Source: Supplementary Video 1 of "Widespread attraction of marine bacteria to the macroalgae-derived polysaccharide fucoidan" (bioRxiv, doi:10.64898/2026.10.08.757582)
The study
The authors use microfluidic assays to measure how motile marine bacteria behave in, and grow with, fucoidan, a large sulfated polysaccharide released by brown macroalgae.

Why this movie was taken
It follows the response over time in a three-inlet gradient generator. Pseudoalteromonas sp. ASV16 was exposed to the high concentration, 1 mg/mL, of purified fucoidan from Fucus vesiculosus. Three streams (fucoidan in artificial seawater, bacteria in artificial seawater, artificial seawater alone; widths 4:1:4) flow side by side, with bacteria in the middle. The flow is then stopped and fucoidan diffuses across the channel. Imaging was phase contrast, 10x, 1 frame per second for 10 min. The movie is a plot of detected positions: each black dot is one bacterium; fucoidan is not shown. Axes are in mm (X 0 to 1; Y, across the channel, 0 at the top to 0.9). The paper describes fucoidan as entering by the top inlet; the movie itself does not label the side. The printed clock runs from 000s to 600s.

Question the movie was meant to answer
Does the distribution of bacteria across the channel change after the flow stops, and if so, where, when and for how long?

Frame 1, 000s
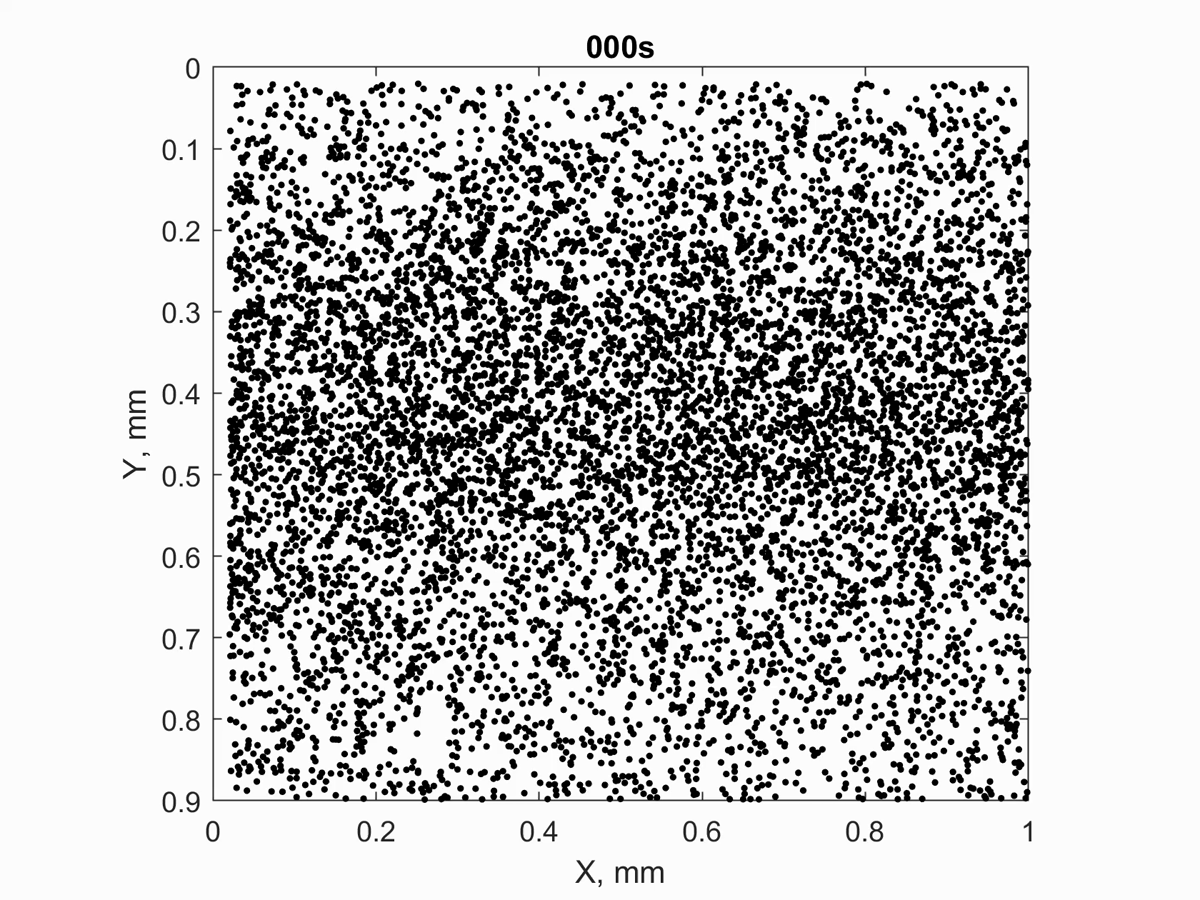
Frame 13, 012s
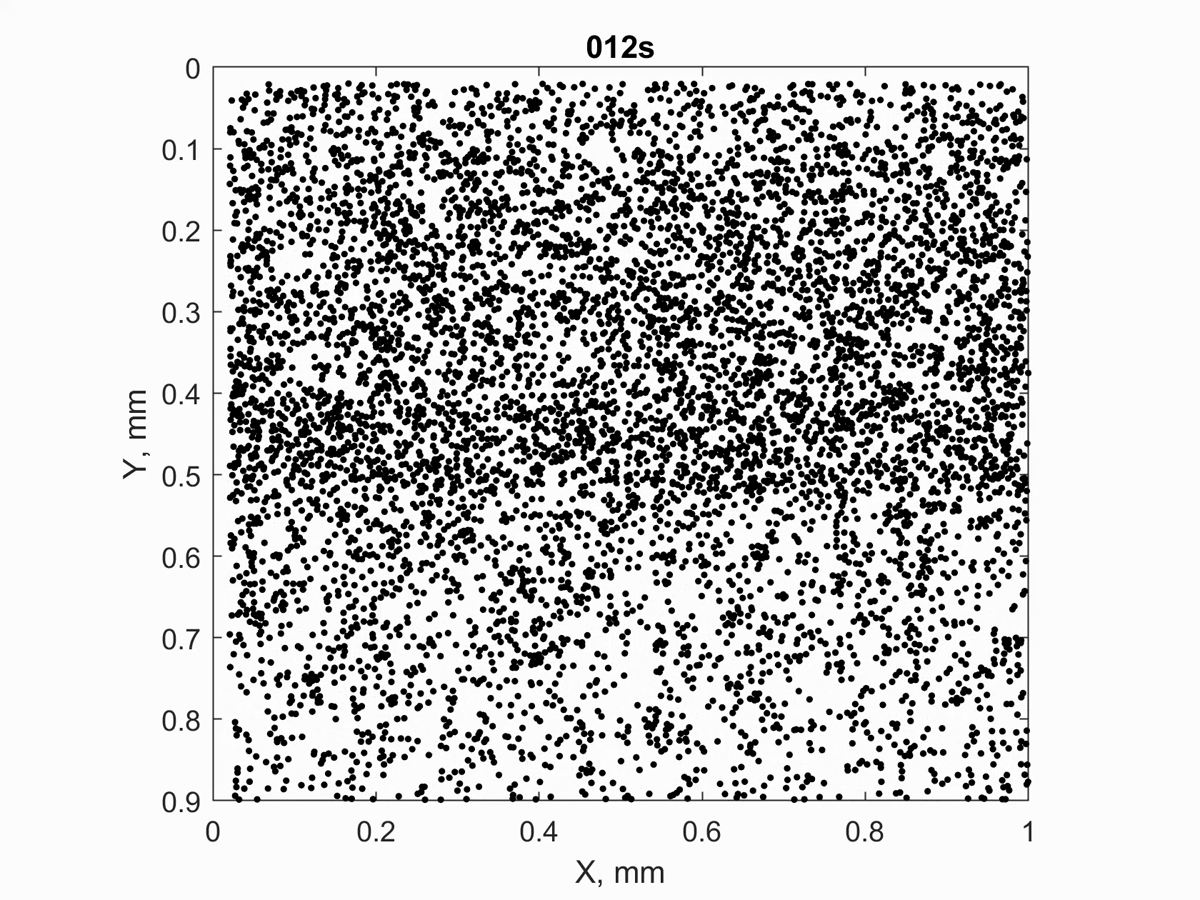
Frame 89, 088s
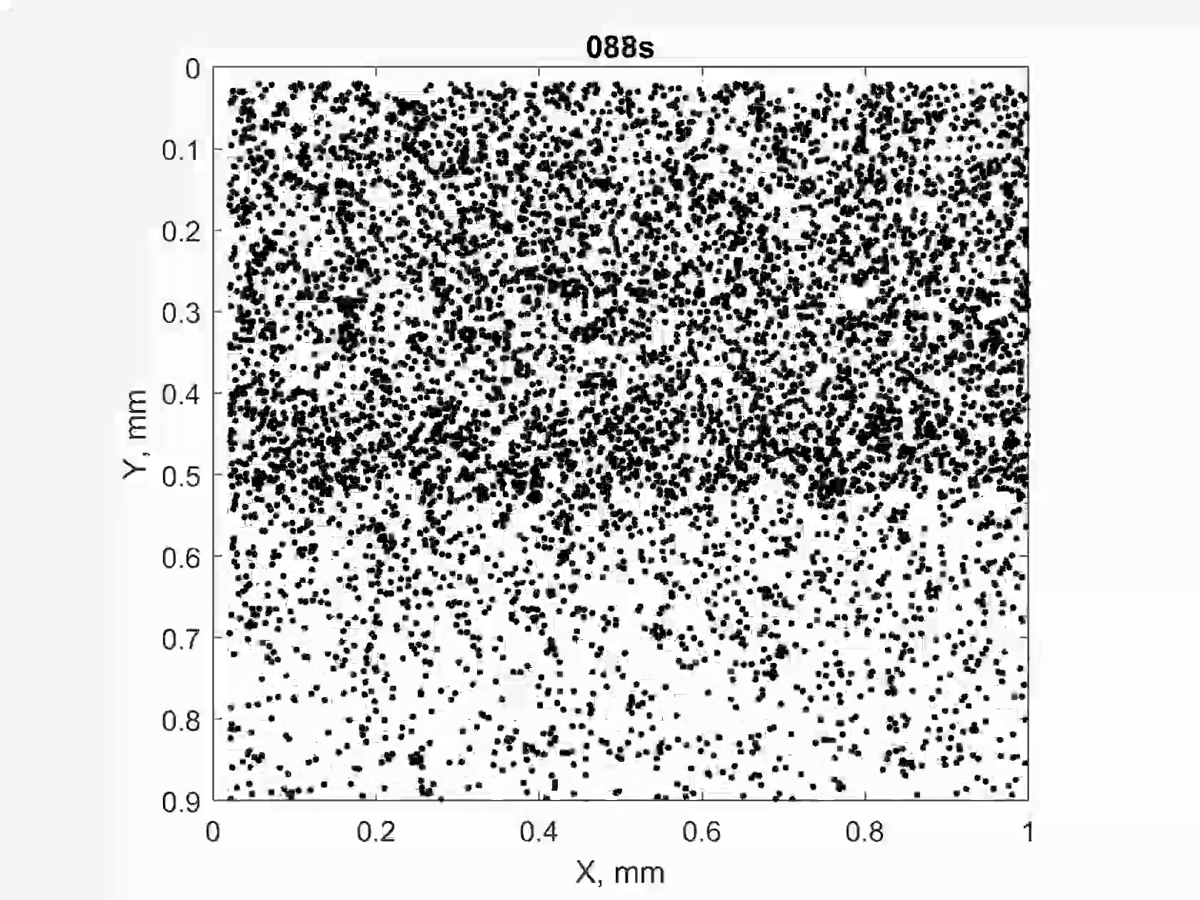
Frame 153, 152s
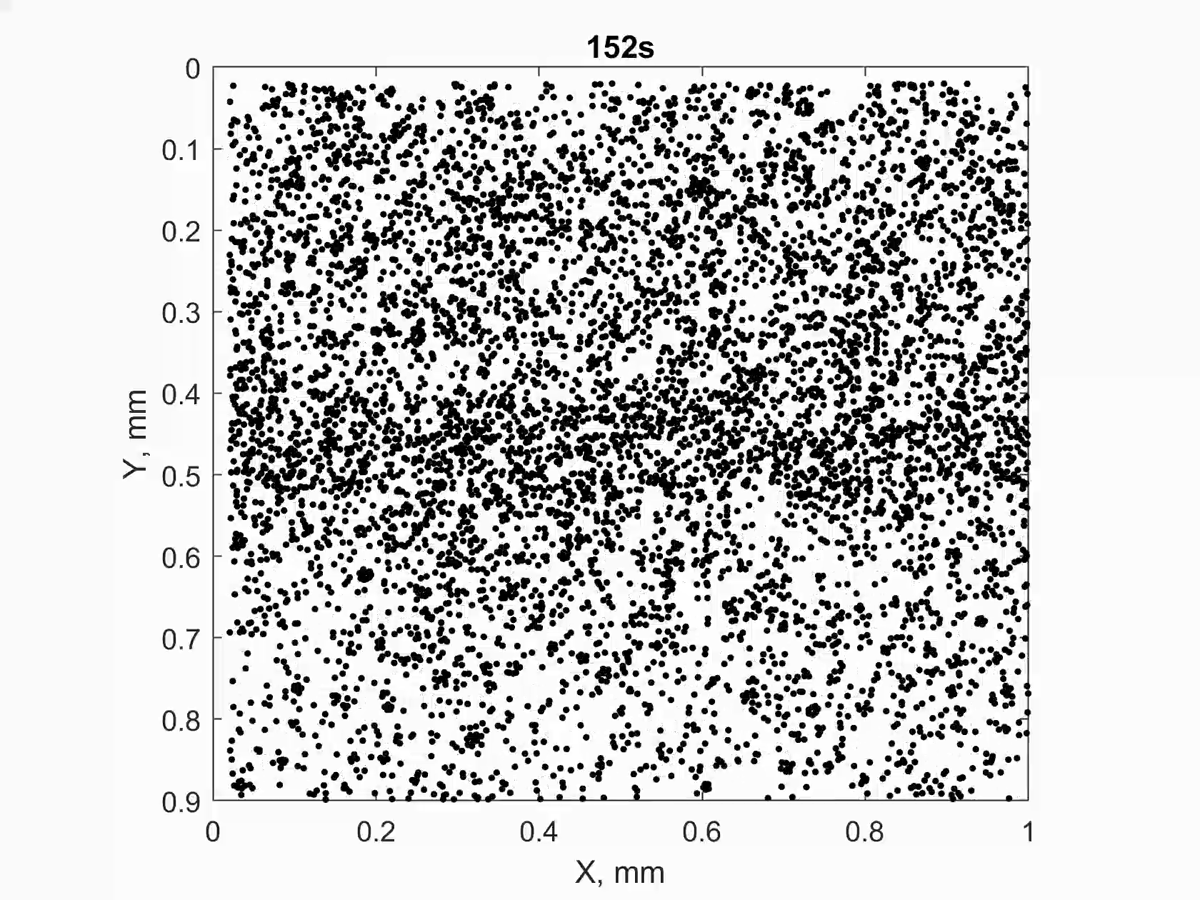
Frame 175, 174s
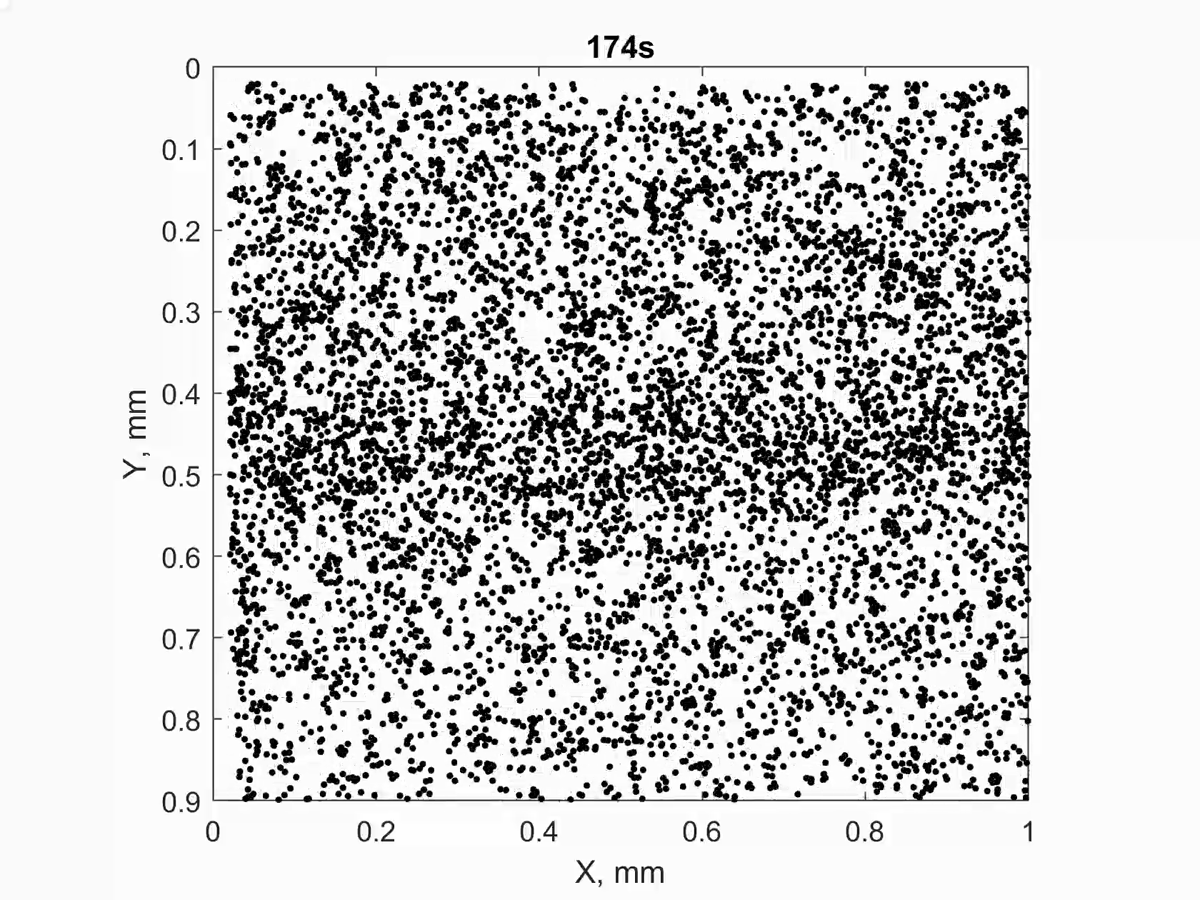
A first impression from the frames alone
Attraction is fast but short-lived, ending before an intact large polymer should have evened out. Seen: cells fill the presumed fucoidan side by 12 s, and the near/far density ratio rises to about 2.8 at 88 s. It then falls to about 1.6 at 152 s, 1.1 at 210 s and 1.0 by 262 s, with no second response to 600 s. Known: a large polymer diffuses slowly, so its gradient near mid-channel should outlast this. Inference: cells may follow a fast-spreading small molecule in the preparation, or sense fucoidan and then adapt, saturate or take up the cue. This strain's stronger response to the largest laminarin fraction (PMC10700628) keeps a polymer cue possible. The timing could tell these apart.

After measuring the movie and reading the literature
Attraction to fucoidan fades before its gradient does
In this movie swimming marine bacteria gather on the fucoidan side for about two minutes and then spread out evenly, although the paper's separate imaging shows that fucoidan is still uneven; the paper already reports this, but its explanation, that only steep gradients are followed, does not fit its own other concentrations.

The finding is real and already in the source paper. What the explanation most needs is missing: no fucoidan-free or swapped-inlet movie, no adaptation test, and no size fraction run in this channel are available.

In Video 1, Pseudoalteromonas ASV16 becomes concentrated on the fucoidan side soon after the flow stops. The near/far ratio is 1.3 at the start, 1.9 at 12 s, 2.9 at 88 s, 1.6 at 152 s, 1.1 at 210 s and 1.0 by 262 s, and stays flat to 600 s. The near side as a whole gains few cells; they move outward within it while the far side loses more than half of its dots. Detections also fall by a quarter in this phase, so some loss may be focus. The later equalisation is a true redistribution, since the total is then steady. Ghosted frames make a false peak near 54 s, and the central band shifts 25 µm or less.

The paper gives the same course, a 60-90 s peak and relaxation by 180 s, and says that disappearance of the gradient cannot explain it. Labelled fucoidan, imaged separately, still slopes at 600 s. An hour-long endpoint assay shows attraction of ASV16 to material above 5 kDa, and none significant below. The reader's premise is therefore supported, its small-molecule suggestion disfavoured, and adaptation left open.

Loss of bias followed by swimming roughly reproduces the decline, but the late fall is faster than a motility coefficient of 1500 µm²/s gives, and motility was not measured here. Threshold and timed-loss models tie; a fast solute fits worse. These were short fits to one movie.

The course is not general. Among four other channel movies, three rise and decline, but none is within 0.1 of zero at 180 s. Video 4 holds above 0.9 to about 240 s; Video 5 collapses and returns to 0.57 at about 300-350 s; Video 6 has not relaxed when its usable record ends. Fig. S7 shows the long plateau and the second wave, undiscussed in the text I read.

This weakens the authors' fixed threshold of 0.005 mg/mL/µm. A 0.001 mg/mL source stays roughly 450-fold below it yet is reported to repel; 0.1 mg/mL L. hyperborea fucoidan stays below it, if it spreads like Fucus fucoidan, yet attracts almost all motile cells. The alternative mechanism is untested.

Video 2's margins mirror Video 1's, suggesting a flipped axis that Methods do not describe; its sign rests on an unseen inlet orientation. Figs 1, 2, 4 and S9 were not opened as images.

Interest is low because the observation is published; the useful remainder is that the paper's own other concentrations argue against one steepness threshold.

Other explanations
Probabilities are rough and overlap, since causes can combine.
1. Absolute steepness threshold of 0.005 mg/mL/µm (the authors). For: fits Video 1 (fitted about 0.0041). Against, by arithmetic: with the steepest normalised gradient of about 1.1 %/µm (Fig. S10), a 0.001 mg/mL source reaches about 1.1e-5 mg/mL/µm, roughly 450-fold below threshold, yet is reported to repel; a 0.1 mg/mL source reaches at most about 0.0011, yet β reaches 0.96 and rises again later. The second point assumes that L. hyperborea fucoidan spreads like Fucus fucoidan, which is unmeasured. 10% as a universal rule.
2. Fast small molecule. For: it would flatten in minutes. Against: below 5 kDa, ASV16 not significantly attracted (bar about 1.1), above 5 kDa 12.2 (Fig. S3); worse fit, 0.086-0.092. Kinetics of the fractions untested. 10%.
3. Receptor saturation as fucoidan leaks across. Fit 0.083-0.086. Against: predicts a longer response at lower source concentration, while the L. hyperborea 0.1 mg/mL response collapses earlier than the 1 mg/mL one (1 movie each). 15%.
4. Adaptation or timed loss. Tied best fit. Against: Video 5's second wave and Video 4's long plateau need a reversible, concentration-dependent version. No direct test. 30%.
5. Chemokinesis (35 to 50 µm/s in fucoidan) giving down-gradient drift (theory, PMC7960630). Could explain the fast late fall. Against: late β only about -0.03. 10%.
6. Bulk flow. Band stable to 25 µm; no control movie. Under 5%.

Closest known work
Nearest: the source preprint 10.64898/2026.10.08.757582 (read in large part), same movie and same finding; nothing in the observation is left as new. What remains is a re-reading of its own data, that duration varies with concentration and polymer.
PMC10365836 (opened, passages): same stop-flow three-stream design with β(t) and a non-motile central band in marine bacteria; small molecules, not a polymer.
PMC10700628 (opened, passages): ASV16 strongly attracted to laminarin, most to the >3 kDa fraction; ISCA endpoint, no time course in the passages read.
PMC7960630 (opened, passages): theory of chemotaxis with chemokinesis, including a transient pulse; no fucoidan.
Not opened, abstract only: PMC12423644 (drift in time-varying gradients), PMC12872454 (fucoidan degradation).

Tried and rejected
- First axis calibration included the axis labels; redone in a check.
- The apparent peak of 0.64 at 54 s lies among ghosted frames.
- Video 2 as a mirrored copy of Video 1: rejected, flipped-frame correlation 0.04-0.07 at 4 of 4 times.
- Cross-channel drift: rejected, band shift 25 µm or less.
- Linear gradient-following with fucoidan diffusion: rms 0.181.
- A single exponential gave a decay time of 40 s for Video 1, 123 s Video 2, 95 s Video 4, 53 s Video 5: no common relaxation time.
- Models were fitted to 1 movie only, with short searches; ties and rankings are weak evidence.
- Video 6: accumulation at the top, then a plot-axis reset after 207 s; does not match Fig. S7E/F, so not used as a control.
- Searches returned no other paper on bacterial chemotaxis to fucoidan. The last read (PMC12423644) failed because no calls were left.

